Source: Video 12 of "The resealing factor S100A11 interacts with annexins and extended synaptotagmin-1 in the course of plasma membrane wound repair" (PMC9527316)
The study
The authors rupture the plasma membrane of single cultured human endothelial cells with a laser, film the response, and test what the calcium-binding protein S100A11 and possible partner proteins do in it. Among these are the extended synaptotagmins (E-Syts), which tether the endoplasmic reticulum to the plasma membrane.

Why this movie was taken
It is the knockdown condition of an E-Syt test. A HUVEC (primary human umbilical vein endothelial cell) was treated with siRNAs against E-Syt1 and E-Syt2 and transfected with YFP-S100A11. Left: YFP-S100A11 (green). Right: the same field with FM4-64 (fire colours, brighter = more signal), a cell-impermeant dye in the medium that fluoresces when inserted in membranes and can enter through a membrane rupture. The medium contains 2.5 mM calcium. A white triangle marks the wound site at the lateral cell edge; the 820 nm laser wound is at t = 0. Confocal, 1.56 s per frame, 120 frames; printed clock (min:s) from -00:02 to 03:04. Scale bar 10 µm.

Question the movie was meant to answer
In a cell depleted of E-Syt1 and E-Syt2, how do the distribution of YFP-S100A11 and the FM4-64 signal behave after a laser wound, where, and over what time?

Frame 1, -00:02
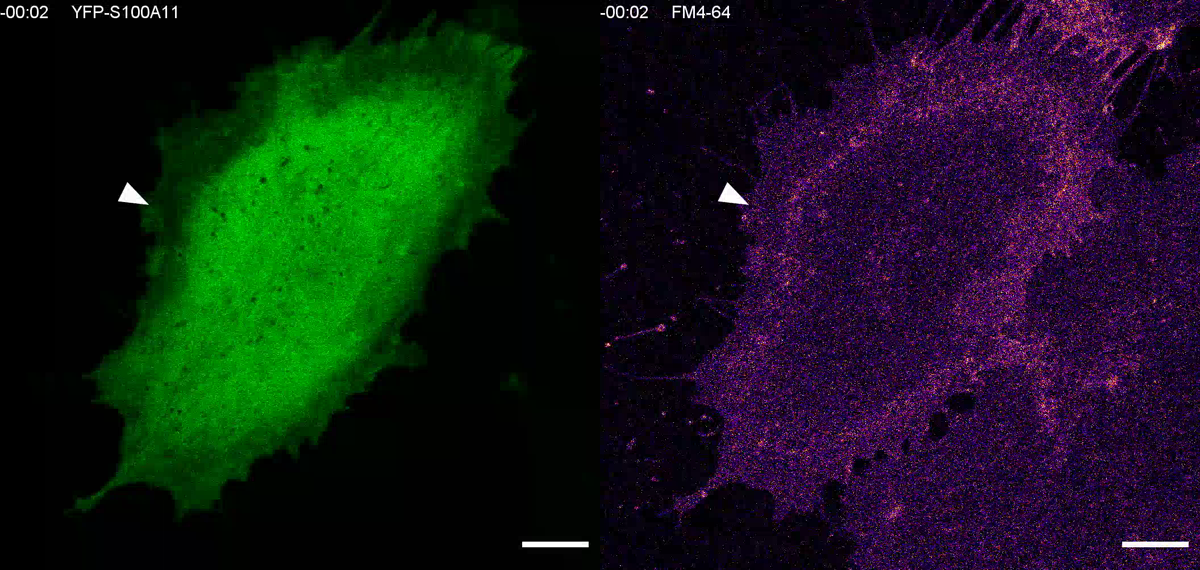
This endothelial cell is still intact and at rest, two seconds before wounding. Millimolar calcium bathes its plasma membrane while the cytosol normally sits near 100 nM, so a tear would let calcium rush in and also start the repair response. S100A11 is a small EF-hand protein. In other work, calcium binding exposes a surface that grips partners such as annexins (PMC10988696), and the complex can bring membranes together. Annexin binding may not be its only route, since an S100A11 mutant defective in it was reported to rescue repair (PMC10988696). E-Syts are ER-anchored proteins whose C2 domains tether the ER to the plasma membrane: E-Syt1 does so when calcium rises, while E-Syt2 can bind at resting calcium (PMC4922586). With both targeted by siRNA, the experiment asks whether S100A11 still gathers at the wound and whether the membrane still reseals, which would limit FM4-64 entry.

For now YFP-S100A11 is diffuse, as expected at low calcium: it fills the thick cell body, looks fainter in the thin lamella because there is less cytosol there, and shows no enrichment at the marked edge. Small dark spots are probably vesicles or other organelles that exclude it. FM4-64 weakly labels the surfaces of this cell and its neighbours, with no bright internal pool, consistent with an unbroken membrane. The knockdown itself cannot be judged from this frame.

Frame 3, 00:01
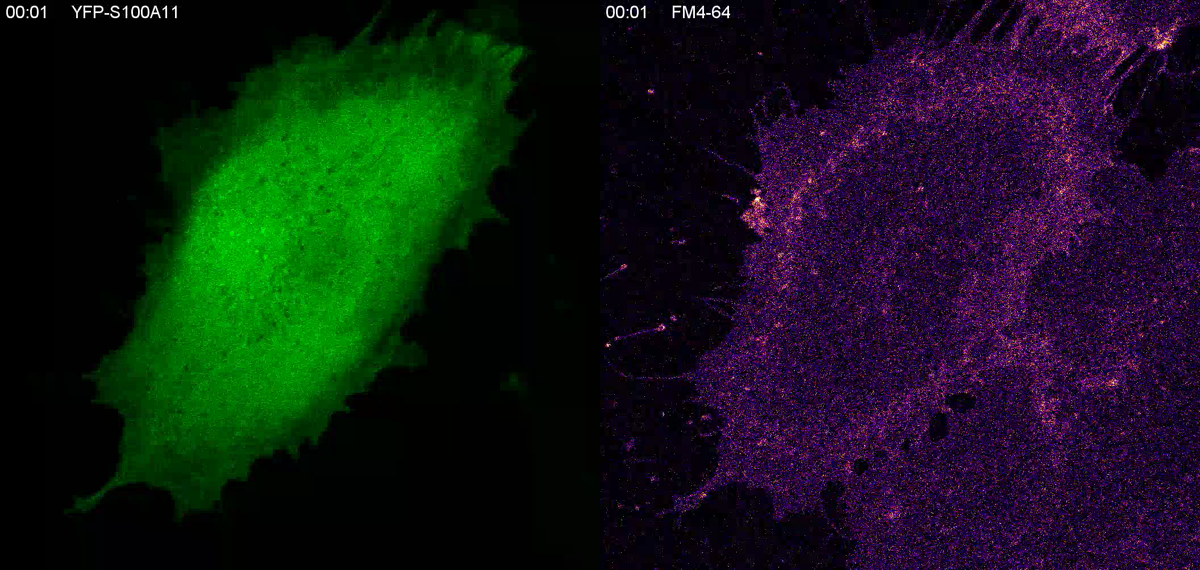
The laser has torn the plasma membrane at the marked edge, and a small lobe of lamella there has lost its cytosol within one frame. YFP-S100A11 in that lobe drops from lamellar level almost to background, leaving a notch in the YFP outline. FM4-64, unchanged at 00:00, now fills the lobe as a bright patch several micrometres across, probably by inserting into its broken membranes. A fainter dye rise, largest beside the tear and fading over about 10 µm, reaches the adjoining lamella and body edge, so some dye may have entered the cell.

YFP-S100A11 is already shifting toward the injury, though it does not yet form a focus. The lamella flanking the tear brightens by about a third and the wound-facing body by a few percent, while regions more than 20 µm away dim by about 7%. Calcium entering the breach is probably drawing S100A11 toward that side, as a similar wound-facing rise occurs in other injured cells of this study. However, organelle shadows blur and both channels rise in the same strip, so local thickening or a slight focus shift could contribute. Whether the tear is closing cannot be judged yet.

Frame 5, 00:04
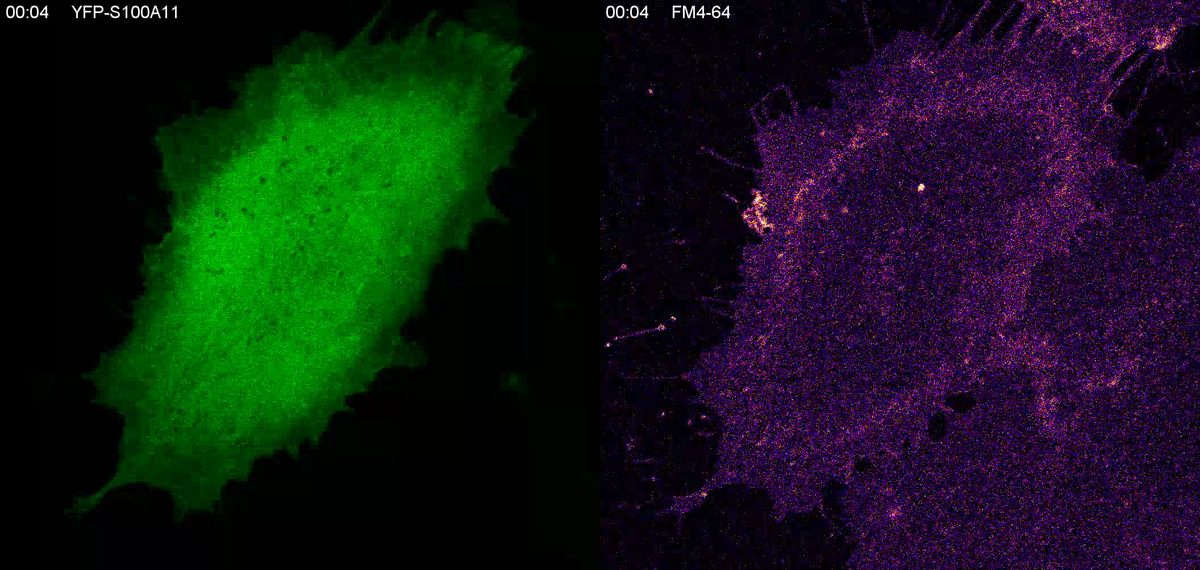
S100A11 has begun to line the wound. A thin YFP line appears at 00:03 on the border between intact cytoplasm and the emptied lobe, and by 00:04 it is about twice as bright as the resting lamella there. Calcium at the breach is probably loading S100A11 onto membrane at this new boundary, directly or through partners such as annexins. The broad brightening of the flanking lamella is starting to fade, so binding at the border now stands out from the general shift toward the wound. The emptied lobe does not refill with YFP, which means that it is no longer connected to the cytosol or can no longer hold it.

FM4-64 in the lobe becomes brighter and clumpier, so its membranes are still taking up dye. A weak haze, up to about a fifth above baseline, persists in the lamella and body edge within about 10 µm, with a few puncta, and does not reach farther in. Entry is therefore small and local, though temporary thickening of this edge could account for part of it. A separate dye spot over the cell body, roughly 20 µm from the tear, first appears at 00:01 and is brightening; it could be a vesicle, a second small lesion or debris.

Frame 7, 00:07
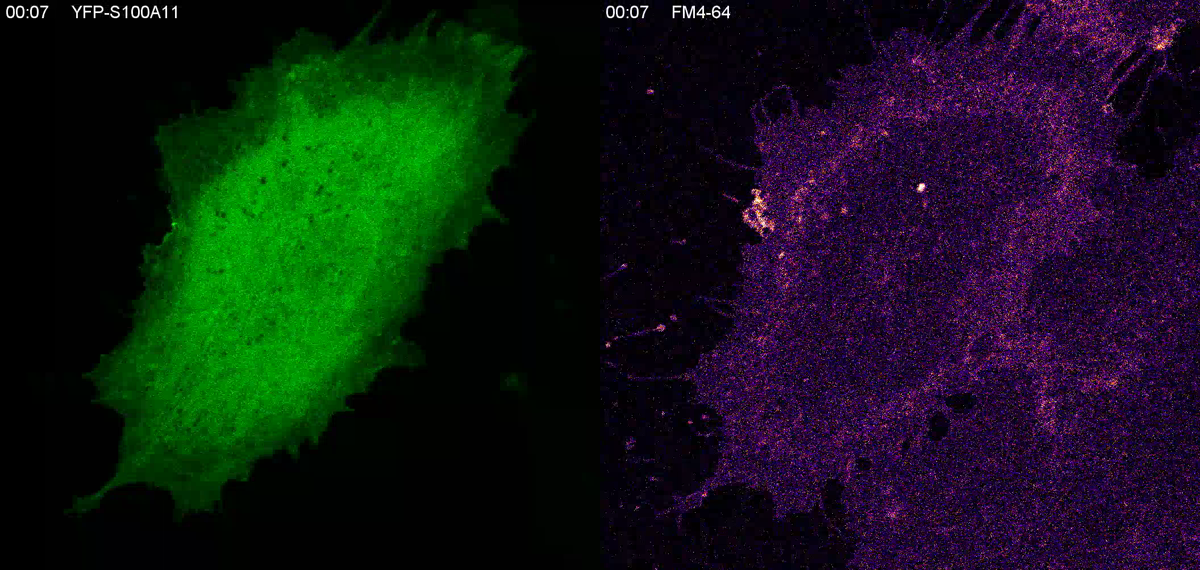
S100A11 recruitment at the wound peaks. The YFP line that formed at 00:03 condenses into a focus at 00:06, nearly three times the resting lamellar level and slightly brighter than the cell body, then is already weaker at 00:07, with a thin rim along the adjoining border. Calcium entering the breach is likely loading S100A11 onto membrane between the intact cytoplasm and the damaged lobe, with annexins as probable but unproven partners. Local bunching of cytoplasm could add to the signal, but its sharp confinement favours binding. If the knockdown is effective, E-Syt1 and E-Syt2 are not essential for this arrival, though they could affect how much S100A11 gathers.

FM4-64 remains bright and clumpy in the lobe, outside the S100A11 border, with a few small puncta in the lamella behind it. The weak haze within about 10 µm of the tear is beginning to decline. Dye is not flooding inward, so damage remains contained, but resealing is not yet proven.

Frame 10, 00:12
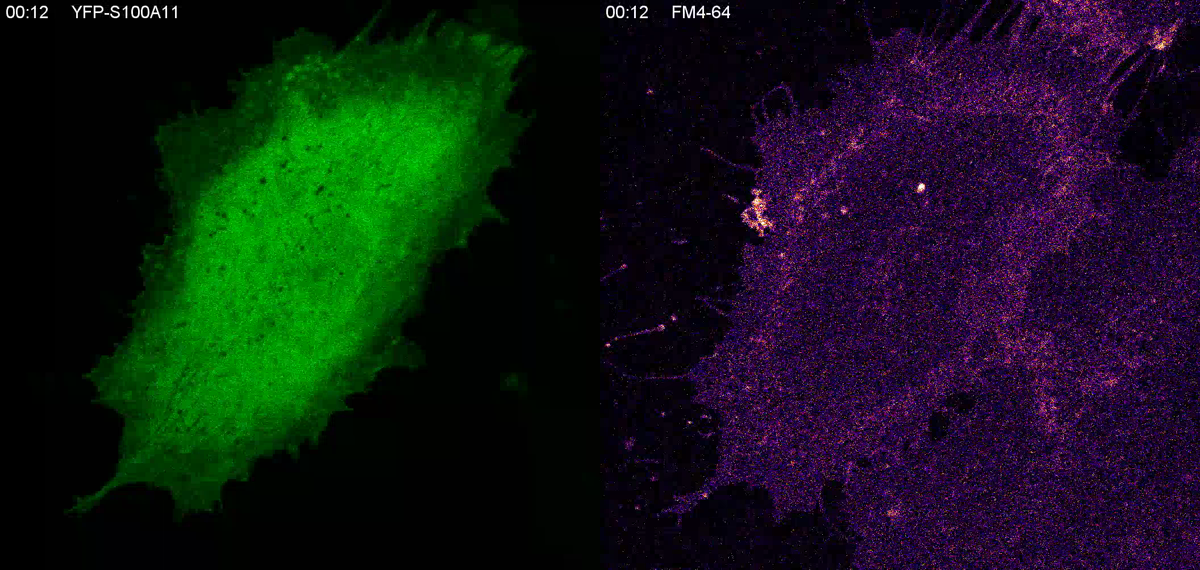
S100A11 does not hold its position at the wound. The YFP focus on the border of the dye-rich lobe has largely gone by 00:09, and by 00:12 only a faint edge remains, so the whole episode from 00:03 lasted about five seconds. Calcium-dependent binding reverses when calcium falls, so resealing or local calcium clearance could have released it. Weak retention after E-Syt loss, or movement out of the focal plane, would look the same. Transience alone is not abnormal: in a cell without E-Syt siRNA from the same study, S100A11 also leaves the wound within 15 to 20 seconds, though it covers far more of the edge first.

FM4-64 stays bright in the lobe, while the weak haze behind it keeps fading, which fits limited entry but does not prove closure. The flanking lamella's YFP returns to about its resting level, so the early shift of S100A11 toward the wound has also ended. The YFP-rich body begins to draw in from the lamella. Farther along the cell margin, small YFP-rich spots become clearer by 00:12. They could be S100A11 on vesicles or thicker membrane folds, and FM4-64 shows no matching rise there.

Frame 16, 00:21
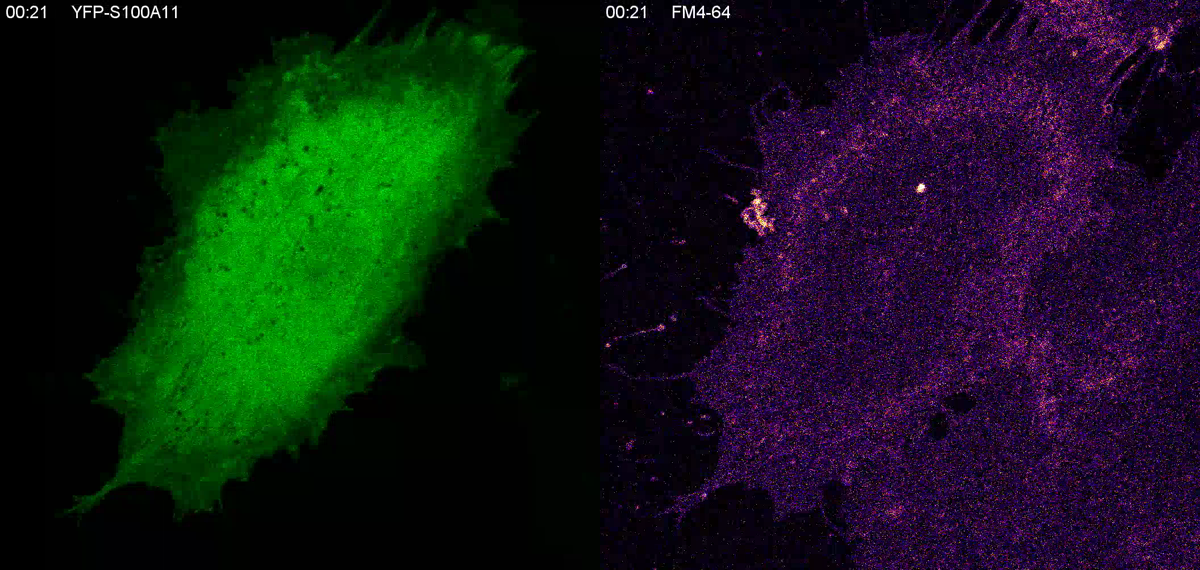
The wound itself has gone quiet, while the cell body draws in. Between 12 and 21 seconds, S100A11 does not return: YFP stays diffuse, and no focus or rim re-forms beside the dye-rich lobe. A continuing strong calcium leak would be expected to keep S100A11 bound near the breach, so local calcium has probably fallen. Poor retention after E-Syt depletion remains possible and cannot be separated in this cell.

FM4-64 supports limited entry. The patch stays bright at the edge but does not grow, and its clumps look like small loops, probably torn membrane that remains accessible to dye. The weak haze seen behind it in the first seconds has returned close to the resting level, so no dye pool is building up inside. A plateau lasting several seconds makes resealing more likely, though slow entry could still emerge later.

The border of the YFP-rich body retreats and the lamella dims, on the wound side and all around the cell; about 8% of the bright body area has been lost since before the injury. Calcium-triggered actomyosin contraction could pull cytoplasm inward, although a focus change would look similar. The YFP-rich spots farther along the margin become sharper and change shape, which favours shifting folds or ruffles over stable S100A11 binding to vesicles.

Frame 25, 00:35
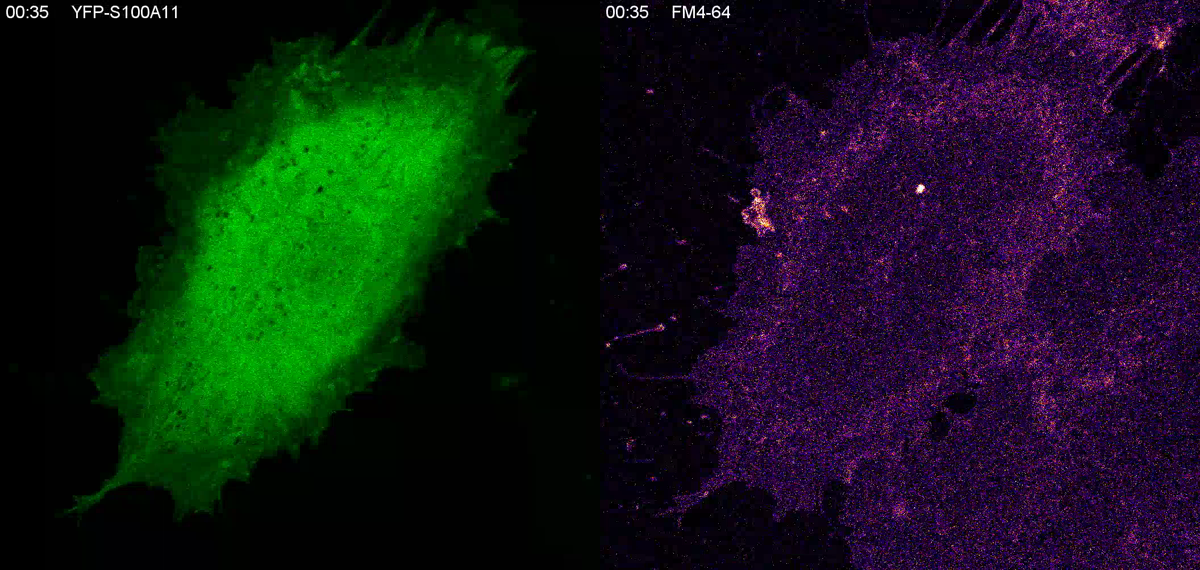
The wound site stays quiet, and the body's early drawing-in has nearly stopped. No YFP-S100A11 focus or rim re-forms at the torn edge through 35 seconds, so the early recruitment remains a single brief episode. FM4-64 keeps its looped patch at the margin at much the same size and brightness, and the cytoplasm behind it does not fill with dye. This longer plateau strengthens the case for a closed or very small breach. A few dye puncta lie in the nearby lamella, possibly endocytic vesicles, but they are too sparse to show wound removal by endocytosis.

The boundary between the YFP-rich body and the dim lamella now moves little, while the body interior becomes slightly brighter. Cytoplasm drawn from the periphery could have thickened the centre, but a slow focus drift would look similar, so this is not evidence of S100A11 binding anywhere new. Beside the wound the lamella's margin starts to creep outward. Small gaps at the contact with the neighbouring cell have closed, so edge movement is not limited to the wound.

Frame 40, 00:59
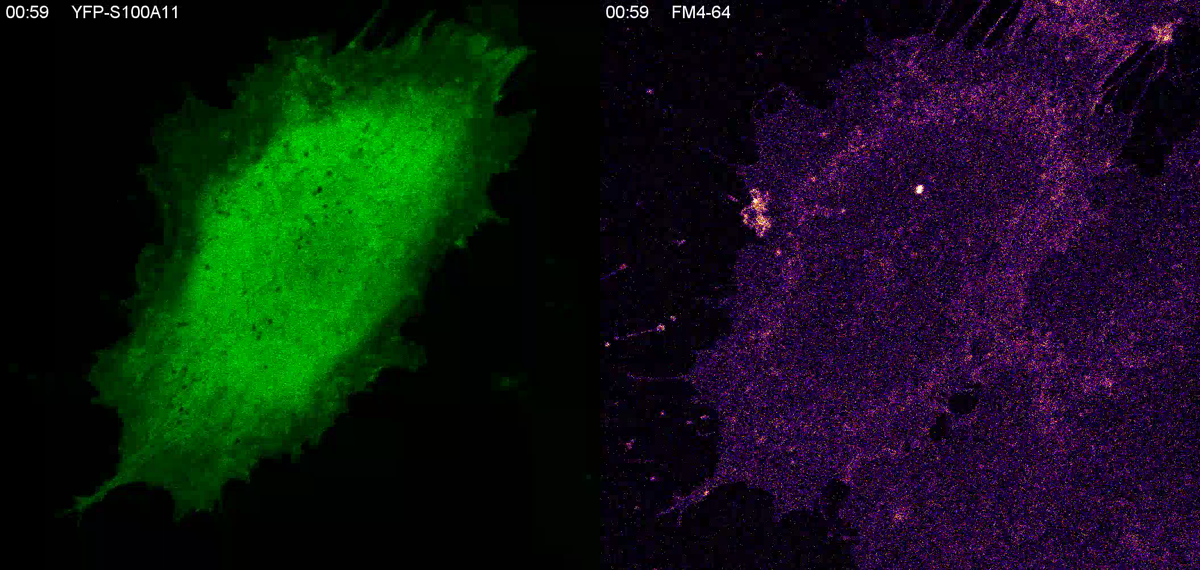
The wounded cell remains stable, and no repair signal returns through 59 seconds. FM4-64 stays in the same looped patch at the torn edge, without growing or spreading into the cytoplasm. An open breach would be expected to keep labelling internal membranes, so nearly a minute of confinement makes closure more likely despite the E-Syt siRNAs, though a tiny residual leak could escape detection. The few nearby dye puncta neither multiply nor clearly carry the patch inward, so there is no visible clearance of the damaged membrane by endocytosis. YFP-S100A11 forms no second focus or rim there, as expected if local calcium has settled, although poor retention after knockdown is not excluded.

The YFP-rich body has almost settled, losing only about 1% more area. The lamella beside the loops instead spreads outward, starting to round off the notch left by the lost lobe. Actin-driven protrusion is the likely mechanism, and the ability to extend membrane so close to the injury fits an intact, working edge. The emptied lobe is not refilled, so the cell grows around the damaged membrane rather than reclaiming it.

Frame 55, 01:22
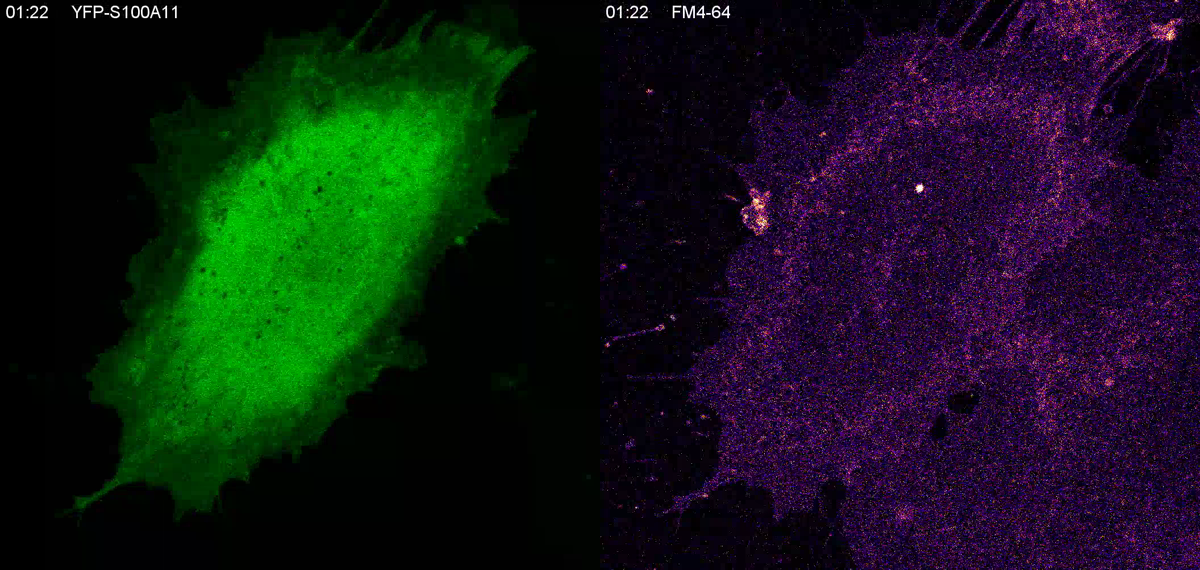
The cell keeps rebuilding its lamella beside the injury, with no new S100A11 response at the wound through 82 seconds. The margin just alongside the looped patch advances by about another micrometre, for a total of roughly 2 to 3 µm since the injury. This local protrusion suggests that the cortex there is working again. YFP-S100A11 shows no late return, making delayed recruitment after E-Syt depletion less likely.

FM4-64 stays in the compact, looped patch at the torn edge. The cytoplasm behind it remains close to its resting dye level, so there is still no sign of dye entering through a persistent breach. The patch is neither taken in nor shed, so resealing, if complete, has left the damaged membrane in place.

The YFP-rich body narrows only slightly more. FM4-64 remains visible as a broad band over the inner lamella around the darker body, probably because upper and lower membranes lie close together there. Membrane signal persisting where YFP is dim favours a thin lamella holding little cytosol over one simply lost from focus, although slight drift could still contribute.

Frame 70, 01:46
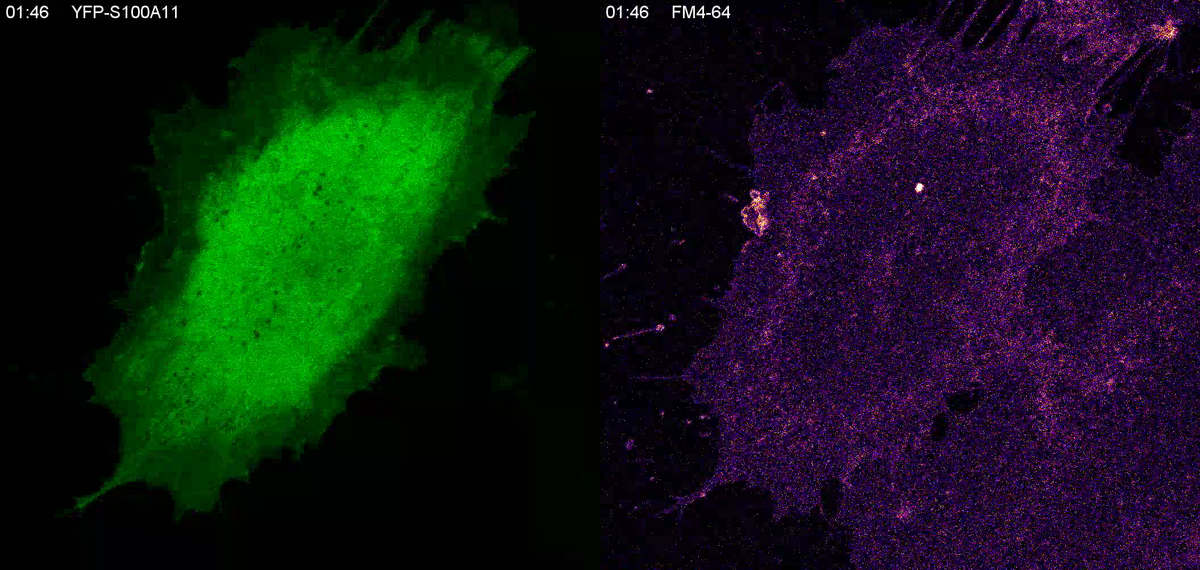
The protruding lamella beside the wound now pauses and pulls back slightly. From about 01:35 a thin YFP line runs along its margin a few micrometres from the loops, becoming clearest near 01:43 to 01:46, while the edge there retreats by about a micrometre. The line is much weaker than the early S100A11 focus and moves with the margin, so it is probably a small ruffle or folded edge holding more cytoplasm. Renewed calcium-driven S100A11 binding is possible but less likely, because nothing gathers at the original wound border and the dye shows no new entry.

The FM4-64-labelled loops remain attached at the torn edge with much the same shape and brightness, and the cytoplasm behind them gains no dye. This steady level suggests the exposed membrane is already close to saturated with dye and that little or none is passing through the wound. Resealing therefore remains the likeliest reading, though a dye plateau is indirect evidence. The loops hold no clear YFP-S100A11, so they are probably damaged membrane left outside the sealed cytoplasm rather than part of a working repair site. The YFP-rich body changes little.

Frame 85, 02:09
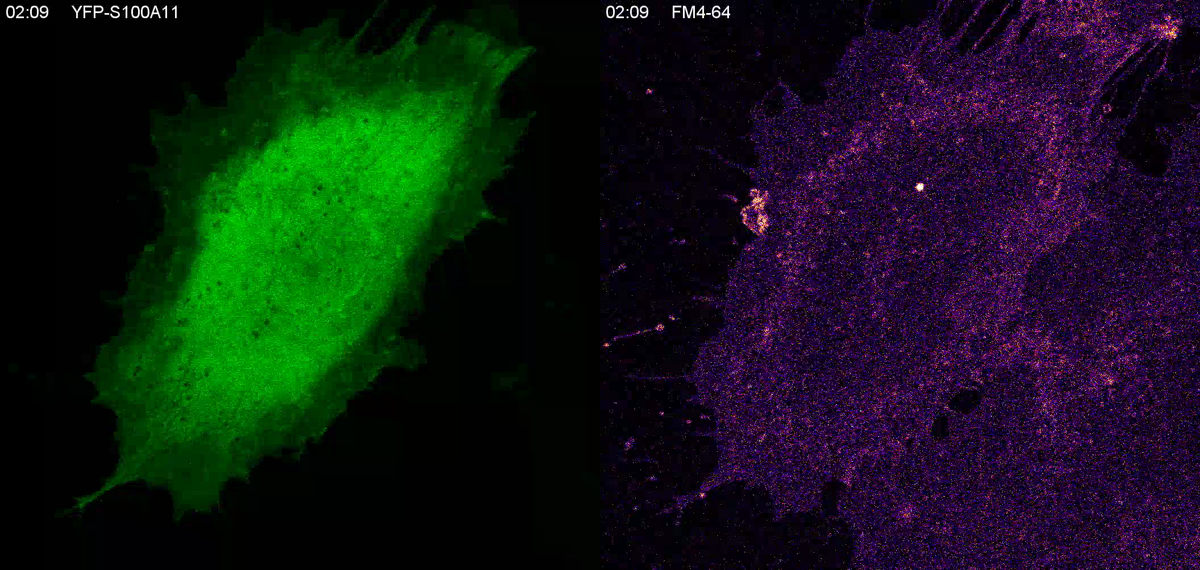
The wounded cell stays settled through 129 seconds, with no new response at the tear. The FM4-64-labelled loops keep their form and brightness at the margin, and the nearby cytoplasm gains no dye. This extends the plateau expected of a closed membrane, still without visible uptake or shedding of the damaged material. YFP-S100A11 remains diffuse in the body. The weak line along the neighbouring lamellar margin fades to a trace, as a transient ruffle would, and no focus forms at the original wound border.

The small YFP-excluding shadows in the body shift position but stay about as numerous and distinct as before, so they are probably the same moving vesicles or organelles and show no new injury response. FM4-64 shows no matching set of bright puncta, so they are unlikely to be freshly internalized, dye-loaded membrane. The isolated dye spot over the body stays fixed, which favours surface debris or an anchored structure over a freely trafficking vesicle. Further retraction of the YFP-rich body is now slight, and the lamellar edge largely holds.

